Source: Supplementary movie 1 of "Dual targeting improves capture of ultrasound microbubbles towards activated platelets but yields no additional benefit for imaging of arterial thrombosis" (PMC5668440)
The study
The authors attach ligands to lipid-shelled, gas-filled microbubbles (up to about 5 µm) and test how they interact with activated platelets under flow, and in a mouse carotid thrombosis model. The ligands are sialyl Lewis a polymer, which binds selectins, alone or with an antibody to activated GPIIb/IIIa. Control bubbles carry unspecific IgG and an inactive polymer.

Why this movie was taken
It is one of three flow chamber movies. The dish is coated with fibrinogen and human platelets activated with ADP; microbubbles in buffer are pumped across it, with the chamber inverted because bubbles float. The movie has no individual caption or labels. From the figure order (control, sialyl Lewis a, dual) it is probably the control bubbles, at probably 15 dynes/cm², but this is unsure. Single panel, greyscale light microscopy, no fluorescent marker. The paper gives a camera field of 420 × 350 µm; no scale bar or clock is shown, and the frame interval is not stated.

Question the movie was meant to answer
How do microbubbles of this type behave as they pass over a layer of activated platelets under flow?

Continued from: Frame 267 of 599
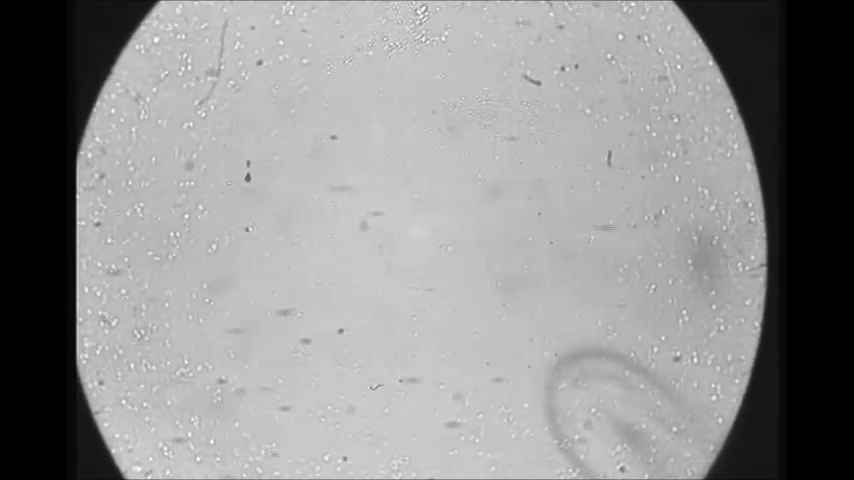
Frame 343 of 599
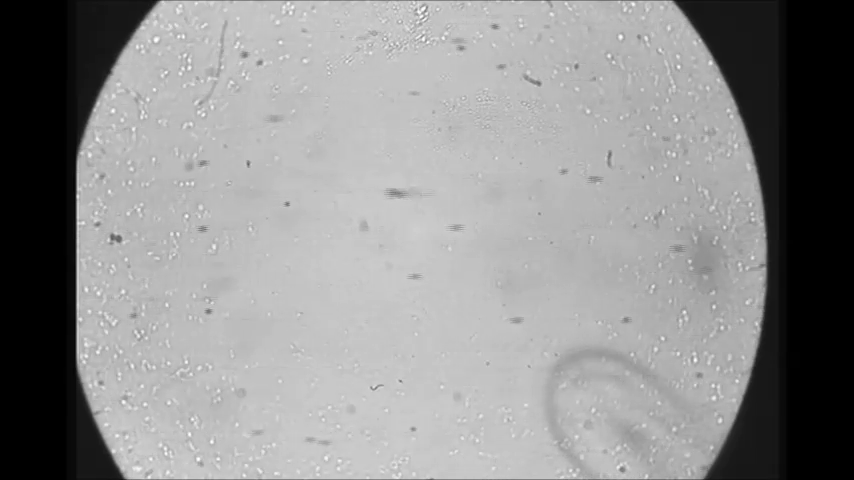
The microbubble arrested at the edge of the centre has let go, so its hold was temporary, but it caught once more on the way. It pulls free at about frame 287, drifts a short way, stops again over the open centre for roughly eight frames, and leaves. Its tapered outline travels with it, so the taper belongs to the bubble, probably a smaller bubble or particle stuck to it, and not to a strand anchoring it. That it stops twice suggests that something on this bubble sticks weakly to the surface.

The smaller bubble leaves the isolated platelet at once. The one near the curved fragment sits against its platelet for about ten frames, rolls round it and goes.

A lasting arrest then appears among the crowded upstream platelets. Two touching dark bodies, probably a bubble pair or small clump, arrive fast near frame 311, stop on a refractile platelet within about three frames and swing round to settle. This is the first lasting hold on visible platelets. Binding through selectin or GPIIb/IIIa is possible, but nonspecific sticking is equally plausible, and one event cannot separate them.

Other bubbles keep crossing and the adherent platelets keep their pattern, so lasting retention remains rare, still compatible with control bubbles.

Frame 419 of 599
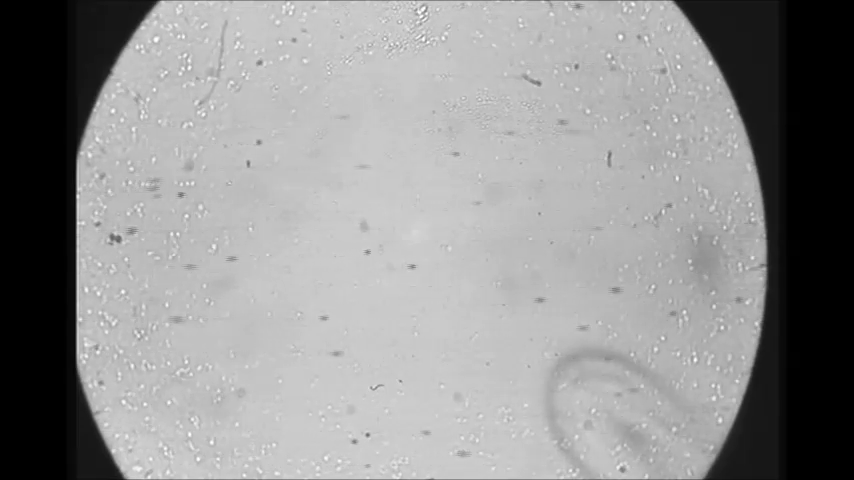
Lasting retention of microbubbles is still rare, but a second long hold begins and several stops are brief. The dark pair or small clump among the crowded upstream platelets keeps its place throughout, so it withstands the drag better than earlier holds. Selectin or GPIIb/IIIa bonds could do this, but so could nonspecific sticking, and no further bubbles build up on it.

Beside the short curved fragment, a body stops from about frame 348 to 387, sitting against a small refractile body, probably a platelet, then slides on past the next platelets. The isolated platelet at the edge of the centre halts another large bubble for a few frames, its third visitor. Toward the chamber's side, one bubble lodges among platelets for about twenty frames and leaves.

Nearby, a compact body creeps past a few refractile bodies, settles from about frame 400 at the place where a bubble paused early in the movie, and is still there at the end, with a moving neighbour closing in. Repeated stops at the same sites suggest that particular platelets or surface spots catch bubbles, by stickiness or by standing proud. Most bubbles cross both flanks freely, and the adherent platelets keep their pattern, still compatible with control bubbles.

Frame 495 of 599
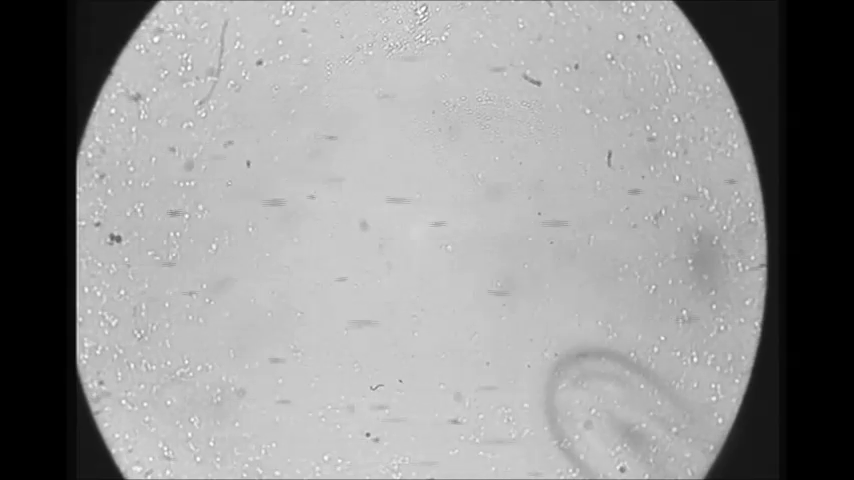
One isolated platelet now stops two microbubbles in turn, and lets both go. A combed bubble reaches the platelet at the edge of the centre and is held against its upstream face from about frame 436 to 460, sharp and ringed. It then tears away downstream as a long comb, while a second, smaller bubble is already approaching on the same path. The newcomer stops at the same place from about frame 467 to 472, looking solid, and also leaves. Since the platelet stays and has stopped bubbles before, it is probably a local obstacle or a sticky spot; a position on the upstream face fits blockage, helped perhaps by weak nonspecific contact or short-lived bonds.

A bubble also pauses in the open centre for a few frames soon after the interval begins, where no platelet can be made out.

The pair on the upstream flank stays put, and the compact body toward the chamber's side is now confirmed as held, although its neighbour left. Both remain at the end. Bubbles still do not accumulate, compatible with control bubbles.

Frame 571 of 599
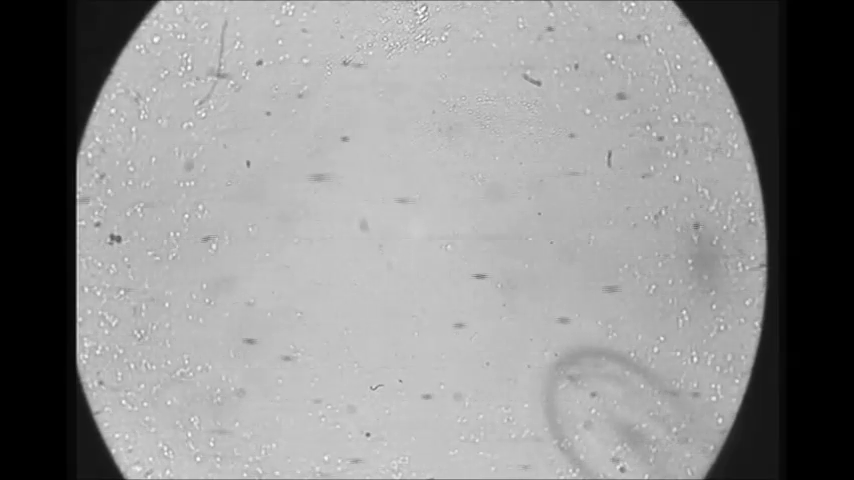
The microbubbles still leave, but platelets now hold some of them in a way that blockage cannot explain. On the upstream flank a large bubble moves through platelets and stops on their downstream side from about frame 498 to 506, then edges away. Near the long threadlike fragment, a small bubble passes a platelet cluster and hangs from its downstream side from about frame 527 to 535, then stops against the next platelet for three or four frames. Drag should carry a bubble away from that side, so something must tether it: nonspecific stickiness, or brief bonds through selectin or GPIIb/IIIa if a ligand is present.

Other stops are less telling. A round bubble slows and works past a platelet chain on the upstream flank, and another halts for a few frames at the edge of the downstream platelets. A compact bubble covers about a third less ground on entering that flank. Bubbles over both flanks are on average slower than over the centre, so contact with platelets, or a path close to that rough layer, probably does add some drag.

The pair and the compact body toward the chamber's side stay held. No new lasting arrest is clear, and bubbles do not accumulate on those already held, still compatible with control bubbles.

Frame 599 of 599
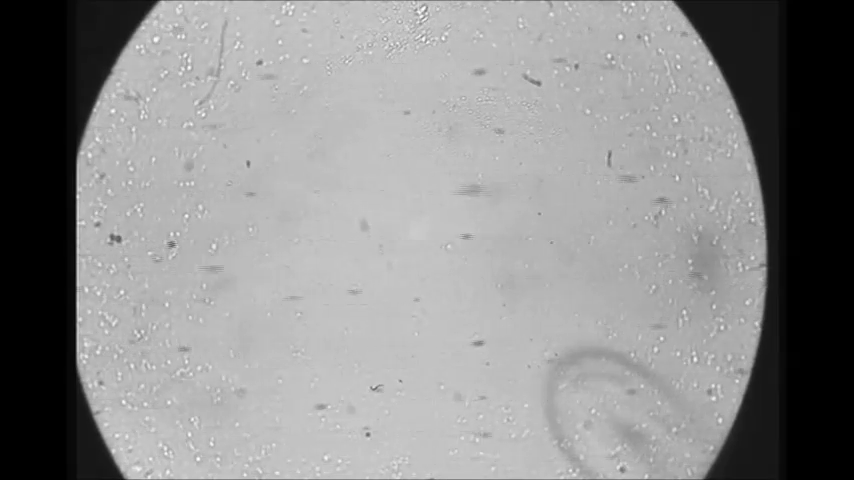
The microbubbles keep leaving the platelet surface as freely as they reach it, and the movie ends with only a few bodies held. One bubble crosses the image of the compact body held toward the chamber's side and emerges downstream at a steady pace. The held body stays, so it neither recruits the newcomer nor is dislodged. The dark pair among the upstream platelets also holds, though selectin or GPIIb/IIIa bonds and nonspecific sticking remain indistinguishable. A bubble that passes close beside this pair slows at a chain of platelets just downstream as the movie ends, so its fate is unknown.

Over the centre, one bubble's steps shorten by about a third and it looks more compact, while a larger bubble from the upstream flank speeds up slightly. Such opposite changes probably reflect shifts in height above the wall, so slowing alone does not show platelet binding. Another bubble passes beside the short curved fragment without stopping.

Overall, brief stops at platelets are fairly common, but lasting captures are rare and bubbles do not build up. That fits bubbles without a working ligand. In the paper's other two flow movies stationary bubbles clearly accumulate, which supports reading this one as the control.

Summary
Adherent platelets on fibrinogen stand in for a thrombus surface, probably holding on through GPIIb/IIIa. Buoyant microbubbles drift against this inverted layer. Each is captured only if bonds form before flow carries it away and then withstand the drag. No clock is shown, so times are frame numbers.

Throughout, bubbles crossed both platelet-rich flanks and the centre, at speeds differing about sixfold, probably because of size and height above the wall. From frame 1 to about 243, stops lasted only a few frames, mostly against platelets or debris. A bubble was held beside a dark spot from about 245 to 287, stopped once more and left. A dark pair or small clump settled on an upstream platelet near 311 and stayed to 599. Another body, toward the chamber's side, settled near 400 and also stayed. Other holds were temporary: one isolated platelet stopped at least five bubbles in turn (about 245, 267, 350, 436 and 467), and near 500 and 530 bubbles were held on the downstream side of platelets. Bubbles were on average about 15 to 20% slower over the flanks than over the centre. The platelets kept their pattern throughout.

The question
These microbubbles mostly pass over the platelet layer, often touch it, and seldom stay. Two bodies were held to the end, without build-up. This movie answers partly. It shows clearly that lasting retention is rare under this flow, as expected of bubbles lacking a working ligand. In the paper's other two flow movies the number of stationary dark bodies roughly doubles or triples, to nearly 90, whereas here it stays near 15, most of them present from the start. That supports reading this movie as the control. It cannot confirm the bubble type, the shear stress or that the platelets are activated, nor separate selectin or GPIIb/IIIa bonds from nonspecific sticking. Stops of one or two frames could be missed.

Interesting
First, the same sites stopped bubbles again and again, above all one isolated platelet, while many other platelets stopped none that could be seen. Some platelets may stand higher or be stickier. I am sure of the repeated stops, but not of the cause. Staining platelets for P-selectin and active GPIIb/IIIa, with height measured, would test it.

Second, two bubbles were held for several frames on the downstream side of platelets, where blockage cannot hold them. A brief tether is likely, perhaps nonspecific. I am moderately sure, because only two cases were clear. Blocking antibodies and high-speed imaging would help.

Third, the centre looks nearly bare of platelets, but the other two movies show the same bare centre and bubbles stick there too. Uneven lighting may hide central platelets, or bubbles may stick to fibrinogen. I am fairly sure that the visible pattern is a poor map of the target. A fluorescent platelet label and a platelet-free fibrinogen dish would settle it.

